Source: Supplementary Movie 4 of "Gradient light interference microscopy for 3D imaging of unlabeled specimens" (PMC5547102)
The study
The authors build gradient light interference microscopy (GLIM), an add-on to a differential interference contrast (DIC) microscope. It combines four phase-shifted images to measure how optical phase changes across a sample, without dyes. They test it on beads, cultured cells and thick, strongly scattering cattle embryos.

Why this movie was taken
It is a time-lapse of one bovine embryo produced by in vitro fertilization, filmed with a 63x/1.4 NA objective. There is no label and no stated treatment; grey levels are optical contrast, not a specific molecule. Whether they show phase gradient or the related mutual-intensity signal is not stated. Bovine embryos contain many lipid droplets, which can look dark or bright depending on focus. Single panel; frames were digitally aligned to correct drift, and the surrounding black area is cropped background. The printed clock runs from 0 to 600 min in 25 frames, about 25 min apart if evenly spaced (the description says 9 hours). Scale bar 30 µm.

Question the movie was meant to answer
What can be seen inside a thick, unlabelled embryo, and how do its cells and their contents behave over time?

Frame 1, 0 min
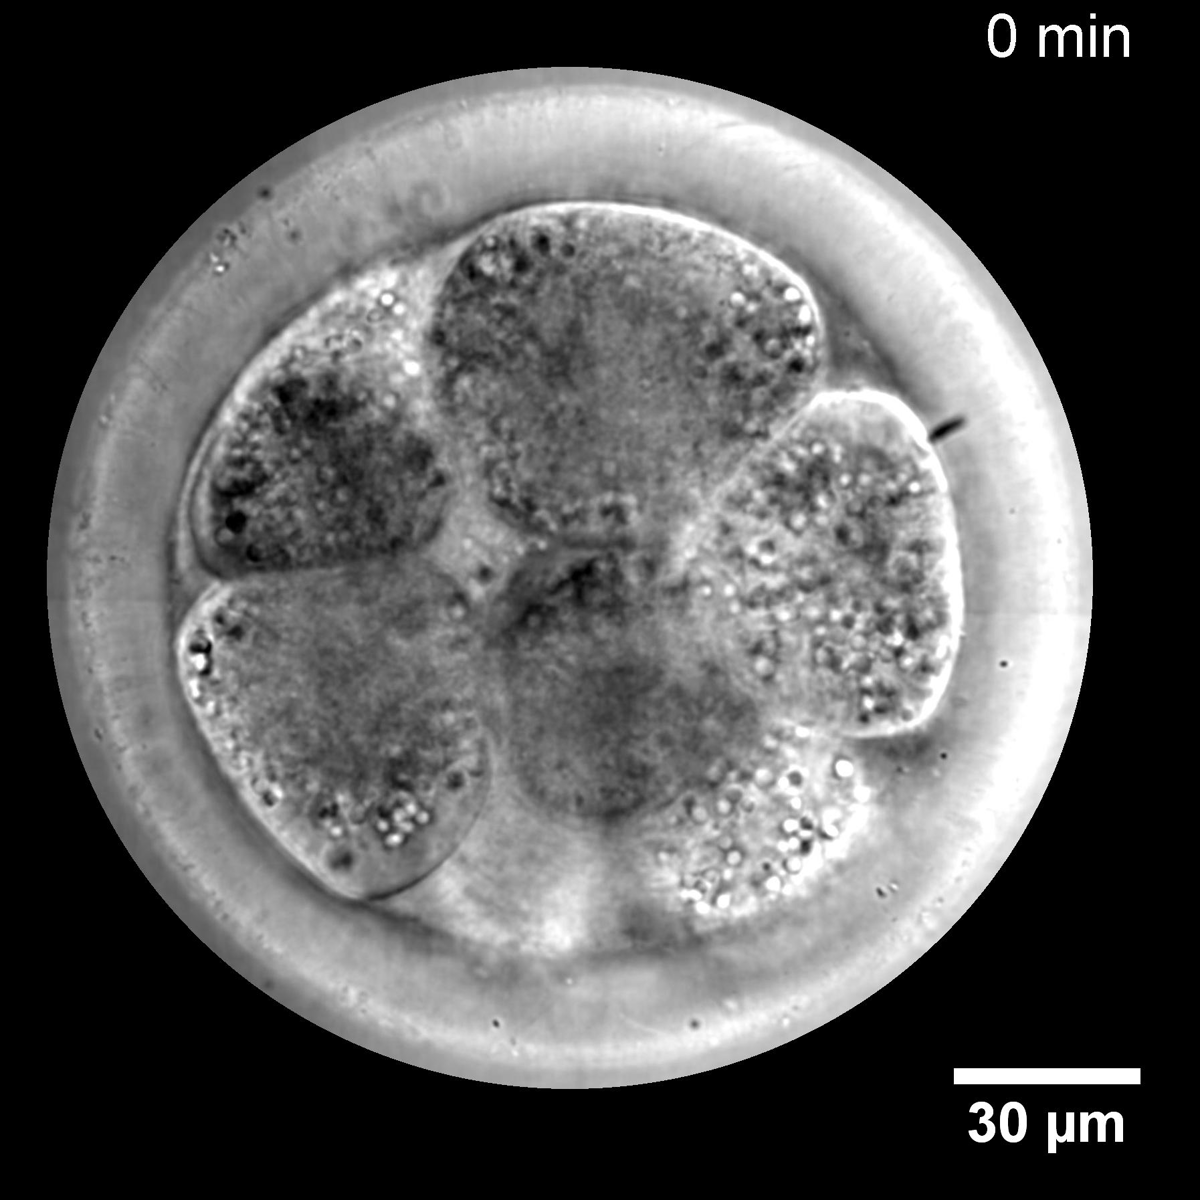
This is a cleavage-stage bovine embryo: a few large blastomeres enclosed in the zona pellucida, the glycoprotein coat that forms the broad outer ring and holds the cells together. At this stage, blastomeres divide without growing between divisions, splitting the egg's cytoplasm into ever smaller cells. In cattle, maternal RNAs and proteins run early development until the major activation of the embryo's own genome at the 8- to 16-cell stage (PMC5840315); compaction and blastocyst formation follow. The experiment asks whether label-free imaging can follow these cells and their organelles through such opaque, lipid-rich cytoplasm.

Six blastomeres have clear outlines, about 40 to 60 µm across, the small upper-left and central cells being the smallest. Two blurred, pale regions, one behind the upper-left cell with droplets of its own and one between the lower-left and lower-right cells, are probably further cells at other depths, so this is probably an eight-cell embryo, though one plane cannot settle the count. The cells have not compacted: they bulge as separate rounded bodies, with clefts and a small fluid gap between them. Round inclusions, probably lipid droplets used as energy stores, crowd the margins of several cells, while the finely granular interiors probably hold mitochondria and other small organelles. No nucleus or spindle is unmistakable, so I cannot assign a cell-cycle stage.

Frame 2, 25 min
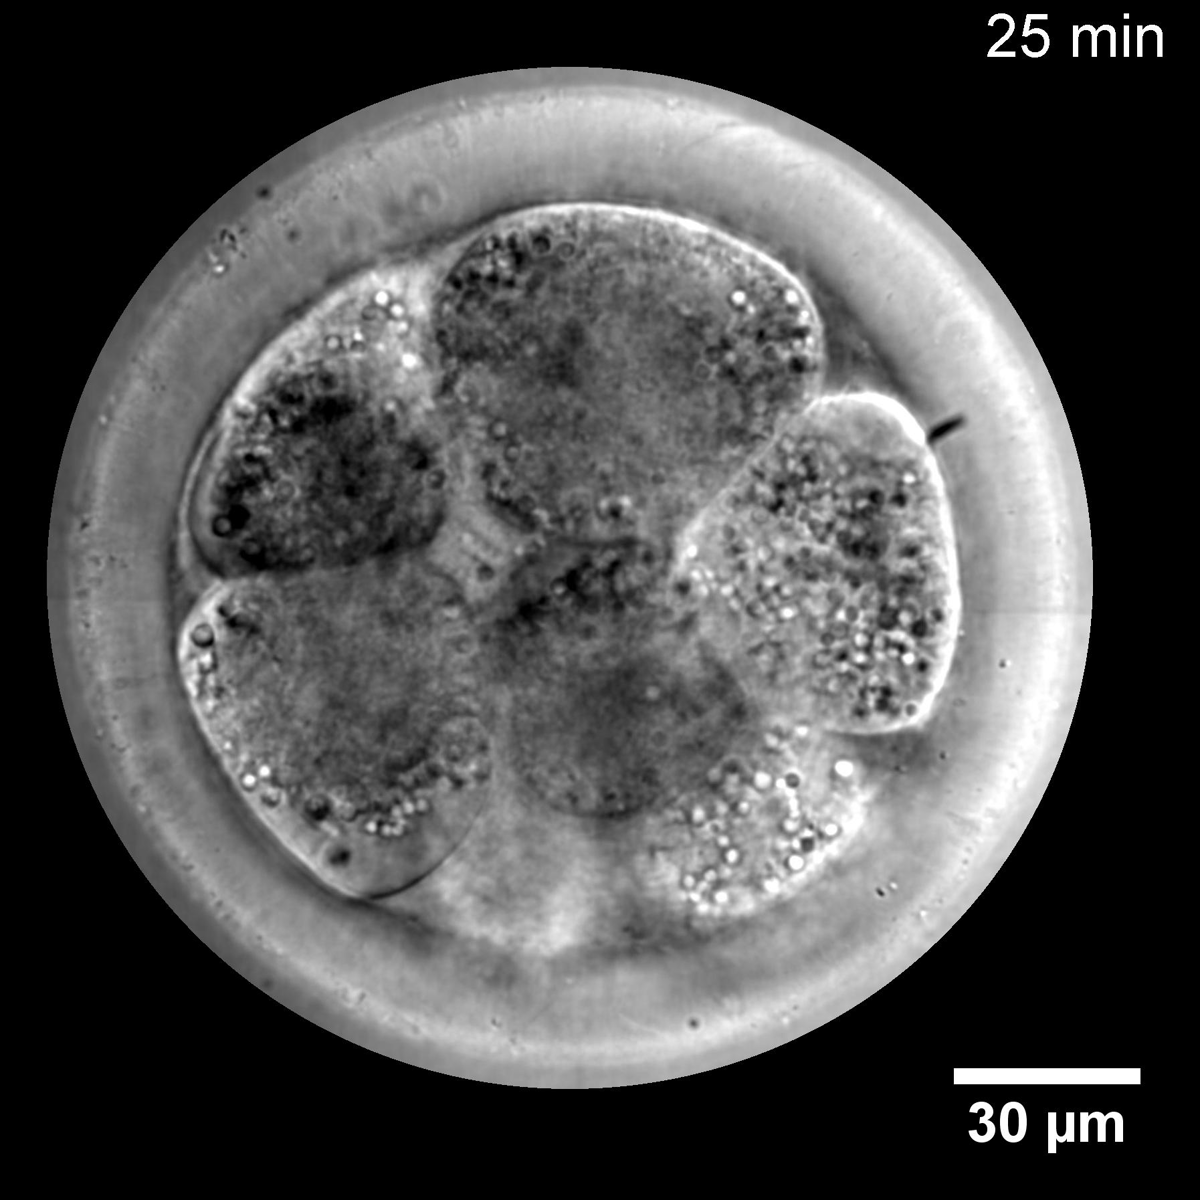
The blastomeres hold their shapes while their contents keep moving, as expected of living cells between divisions, though neither cell-cycle stage nor nuclei can be read here. Cell outlines, contacts and the central gap are almost unchanged: no furrow cuts in and the clefts do not close, so there is neither cleavage nor compaction over these 25 minutes.

Inside, the lipid droplets have rearranged by a few micrometres, most clearly in the droplet-rich cell on the right and in the lower-left cell, where they now form a more distinct arc inside a droplet-poor margin. Some landmarks barely moved, including two bright droplets near the uppermost cell's outer edge, so embryo drift alone cannot explain the mixing; droplets slipping in and out of focus could explain part of it. Motor-driven transport and actin-driven stirring of the cytoplasm probably move them, but this movie cannot separate those from passive jostling.

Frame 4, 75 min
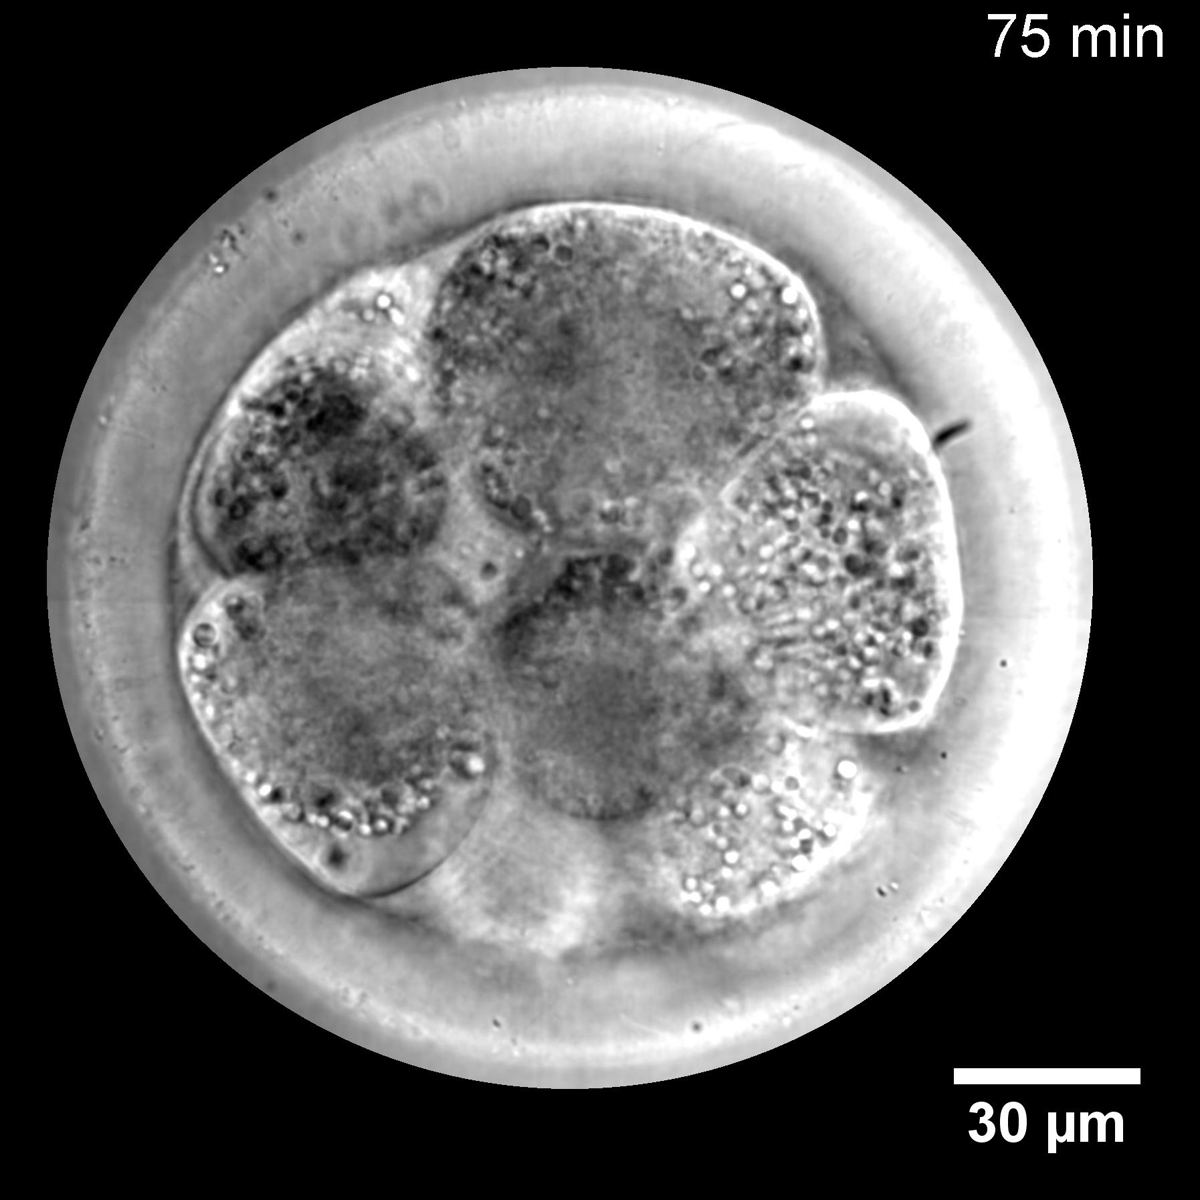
The blastomeres stay undivided and uncompacted while their cytoplasm keeps reorganising: outlines, clefts and the central gap hold, but droplets move by different amounts in different cells. In the lower-left cell, the droplet arc is now more continuous, running along the outer flank and around the granular core, with the droplet-poor margin still outside it. That zoning probably means the cytoskeleton partly sorts the cytoplasm, with mitochondria and other small organelles inside and lipid outside, though a slight focus shift could sharpen the arc. The right-hand cell reshuffles its droplets throughout, whereas the lower-right cell keeps several recognisable ones nearly in place, so mixing differs between cells.

Short, roughly parallel ridges appear at 75 min near the right-hand cell's inner side, where it overlaps its central neighbour; they were not evident at 25 or 50 min. They may be surface folds raised by the actin cortex, or aligned cytoplasmic structures. One frame cannot tell which, and they are not evidence of a spindle.

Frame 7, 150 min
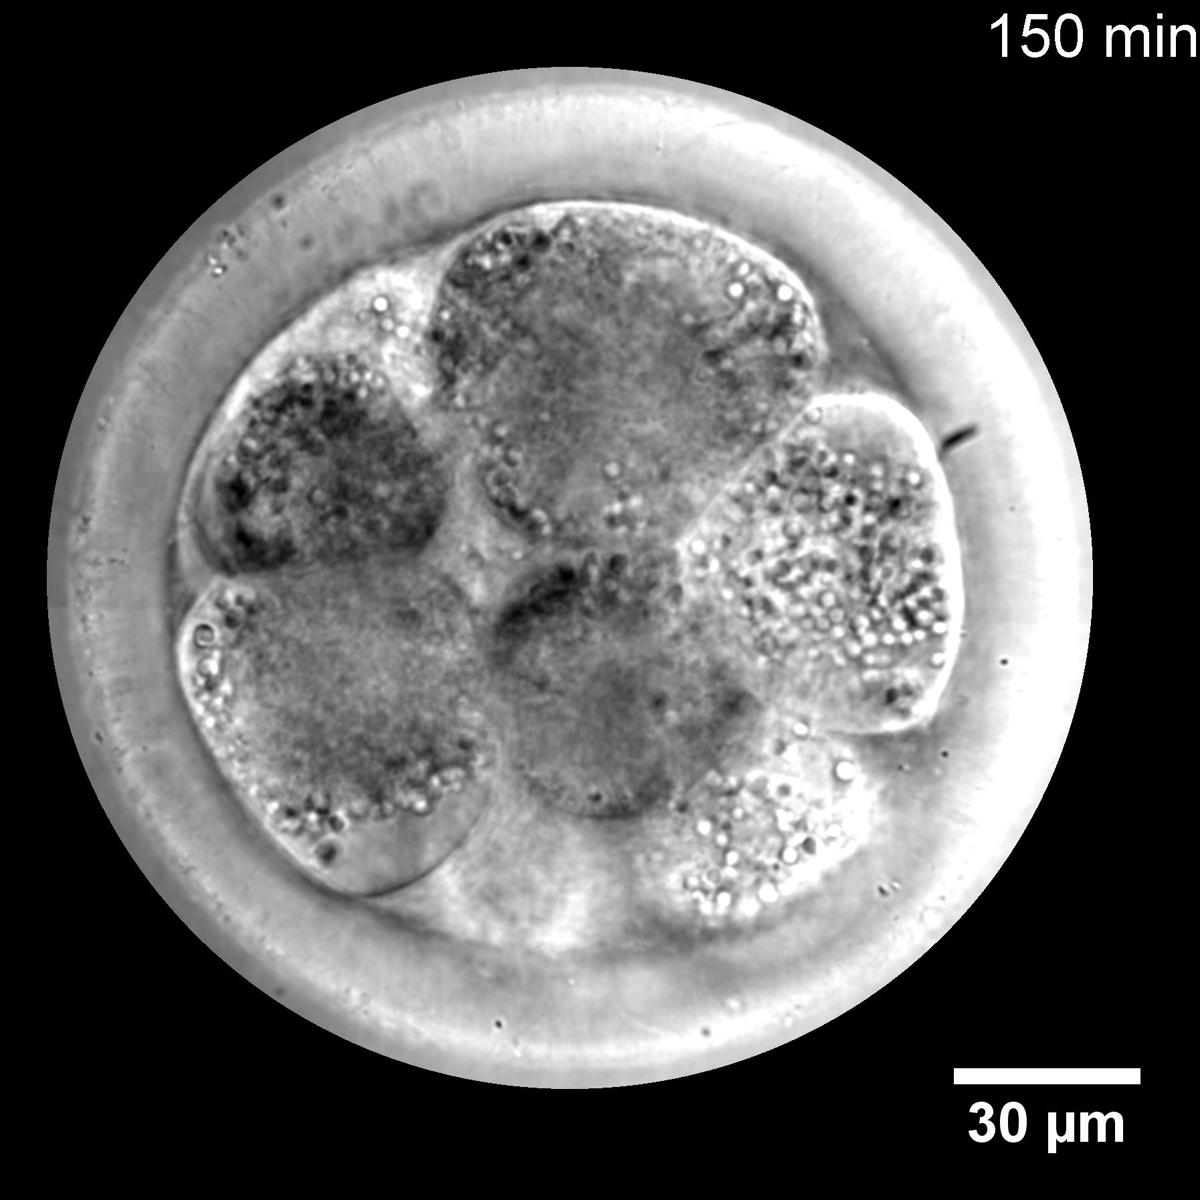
The embryo remains in a quiet stretch between cleavages: no furrow appears, the cells keep their rounded outlines and the central gap stays open, so 150 minutes have passed without division or compaction. Inside, the right-hand cell gathers its lipid droplets into a more central field, leaving the lower, inner cytoplasm largely clear by 125 to 150 min except for a small cluster near its lower edge. Because the outline hardly changes, this is probably internal transport or cortical flow, though droplets leaving the focal plane could contribute.

The lower-left cell segregates further: its droplet arc, which bulged toward the zona at 75 min, flattens into a straighter border by 125 to 150 min, and the clear margin outside it grows by roughly half, to about 140 µm², leaving one dark body behind near the outer edge. The droplets have therefore withdrawn inward, or clear cytoplasm has pushed them back. The ridges noted at 75 min are gone by 100 min, so they were transient or briefly in focus. The uppermost cell now shows similar short streaks beside its two persistent bright droplets, perhaps organelles aligned along cytoskeletal tracks or cortical folds.

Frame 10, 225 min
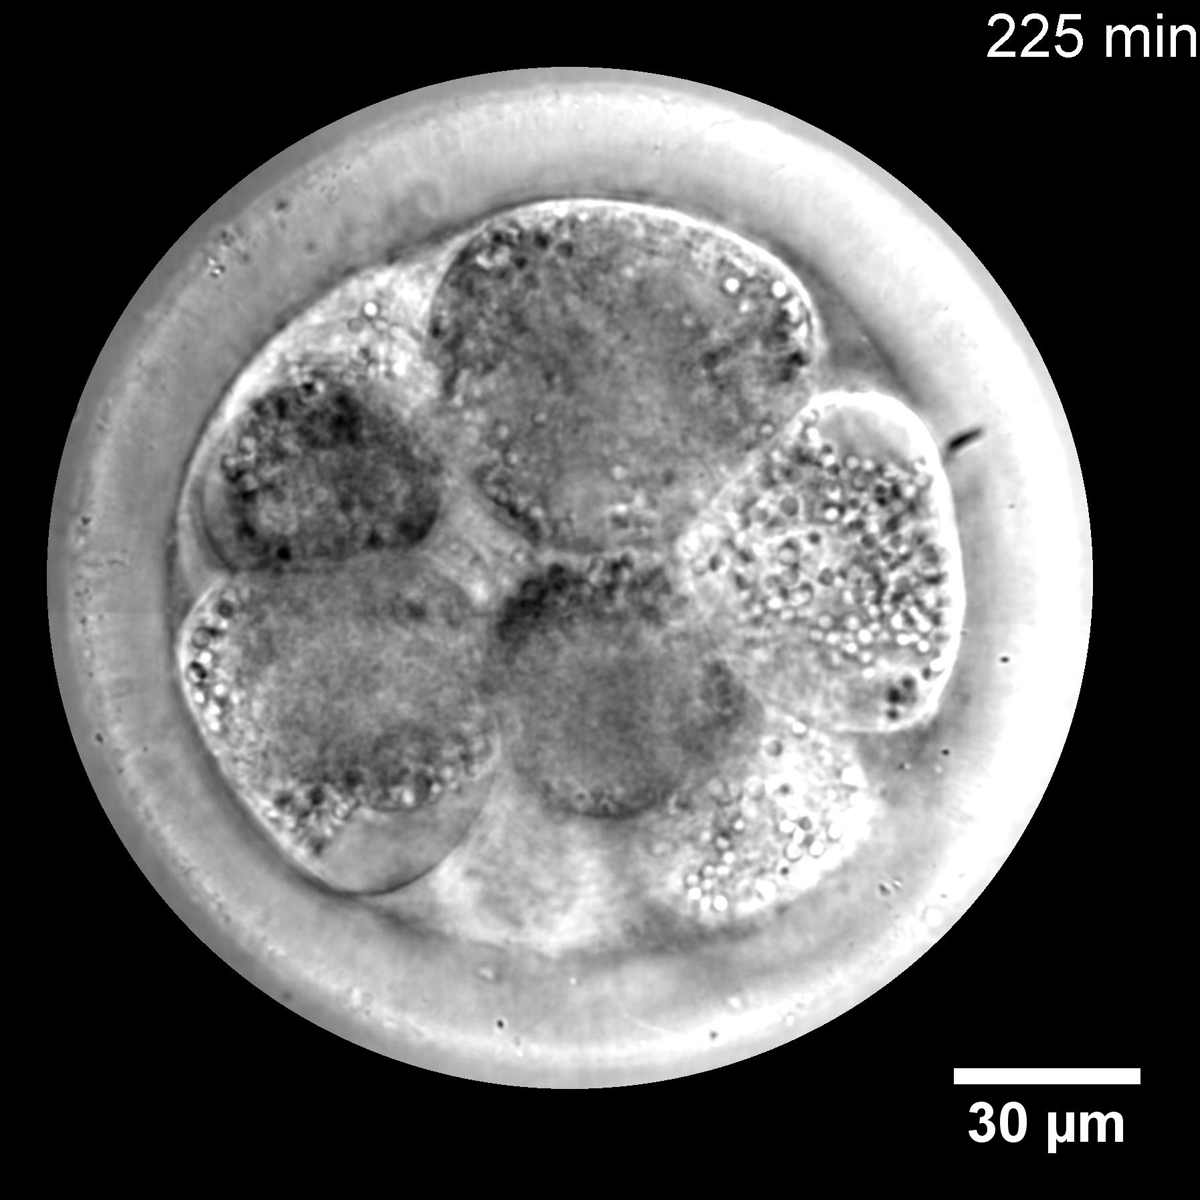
The blastomeres remain in the same quiet stretch between divisions, now 225 minutes long, but each cell maintains a stable internal layout while individual droplets move within it. The right-hand cell keeps its lower, inner cytoplasm and an outer cap next to the uppermost cell nearly free of droplets, while droplets between them keep changing places and the small cluster at its lower edge persists. Because both clear zones last through the whole interval, momentary focus loss is a weaker explanation. Probably a cytoskeletal mesh or packed organelles exclude the droplets, although a lasting tilt of the droplet field out of the focal plane would look similar.

The central cell is zoned too: its granular interior becomes more even, while separate round bodies about 3 to 4 µm across stand in a row along the border facing the uppermost cell, clearest at 175 to 200 min, and others form a dark patch on the flank facing the right-hand cell. The lower-left cell's patchy band thickens again along its inner flank and takes in the dark body left near the outer edge, without filling the clear margin, so these cells probably confine droplets to regions rather than fixing them in place.

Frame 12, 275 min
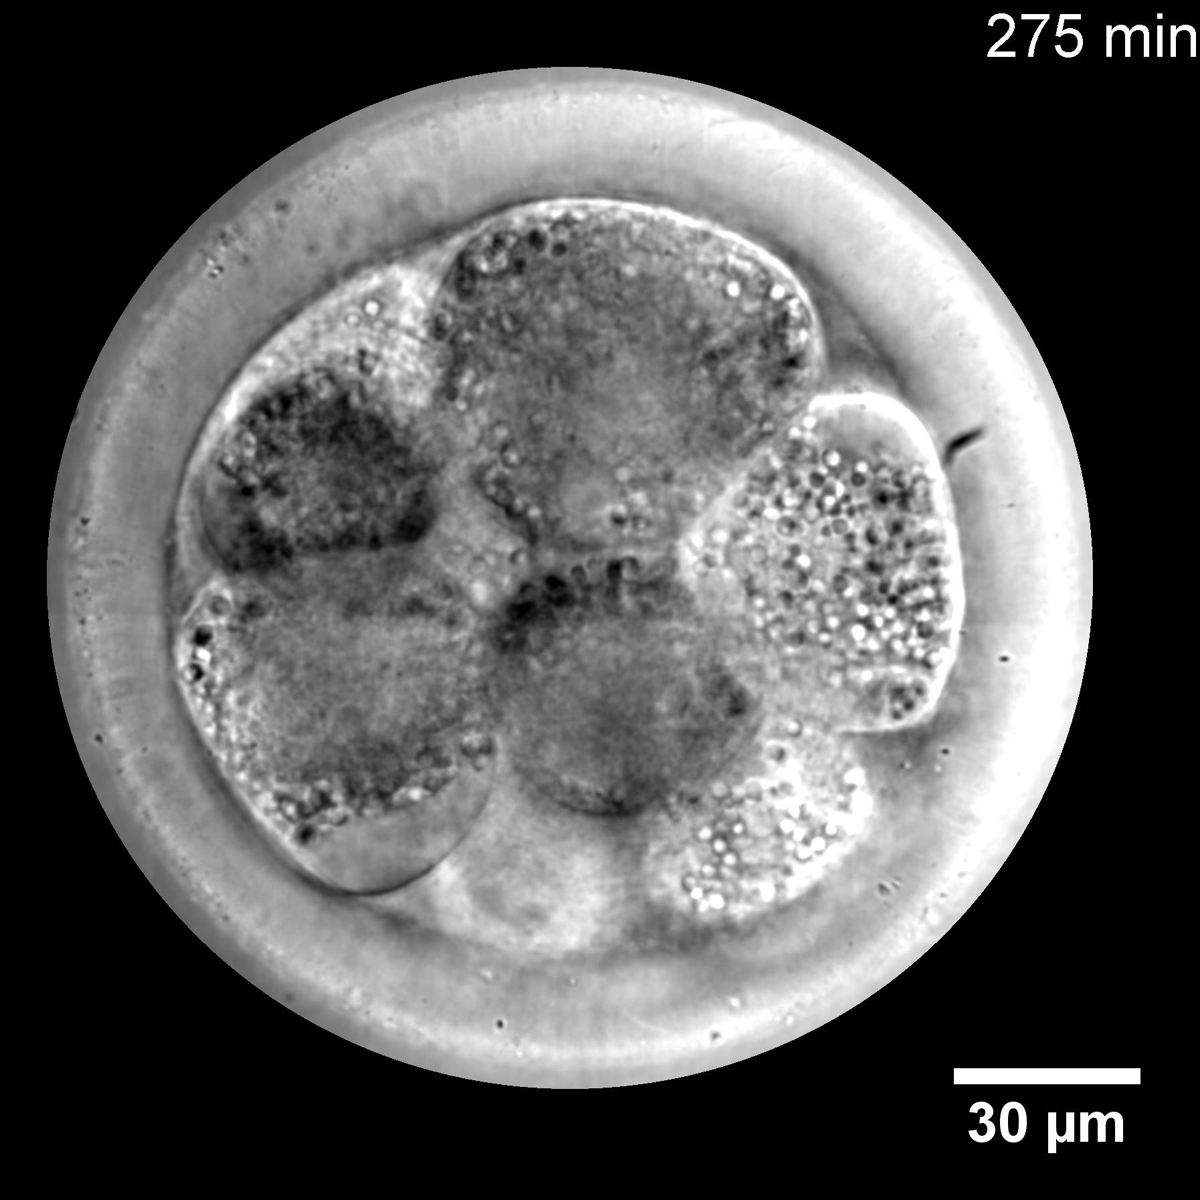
The blastomeres remain undivided and uncompacted through 275 minutes, with their outlines nearly unchanged, so the activity is still internal. In the central cell, the row of round bodies along the border facing the uppermost cell persists, and its members look darker and more distinct at 275 min, while the granular interior stays largely free of them. Because a similar row was already there at 175 to 200 min, this is a lasting peripheral population of droplets, probably held near the cortex. The darkening most likely reflects small changes in depth, so growth or fusion cannot be inferred.

The right-hand cell again reshuffles individual droplets while keeping its outer cap and most of its lower, inner cytoplasm clear, and the small cluster at its lower edge persists. The lower-left cell likewise keeps its droplet-poor margin. This persistence strengthens the case for regional confinement, probably by cytoskeleton or packed organelles. The small upper-left cell has grown quieter: about half of its fine texture now stays within 1 µm over 25 min, against about a quarter in the first two hours. Small round bodies also lie across the central gap, so part of what I called a fluid gap may overlie a deeper cell.

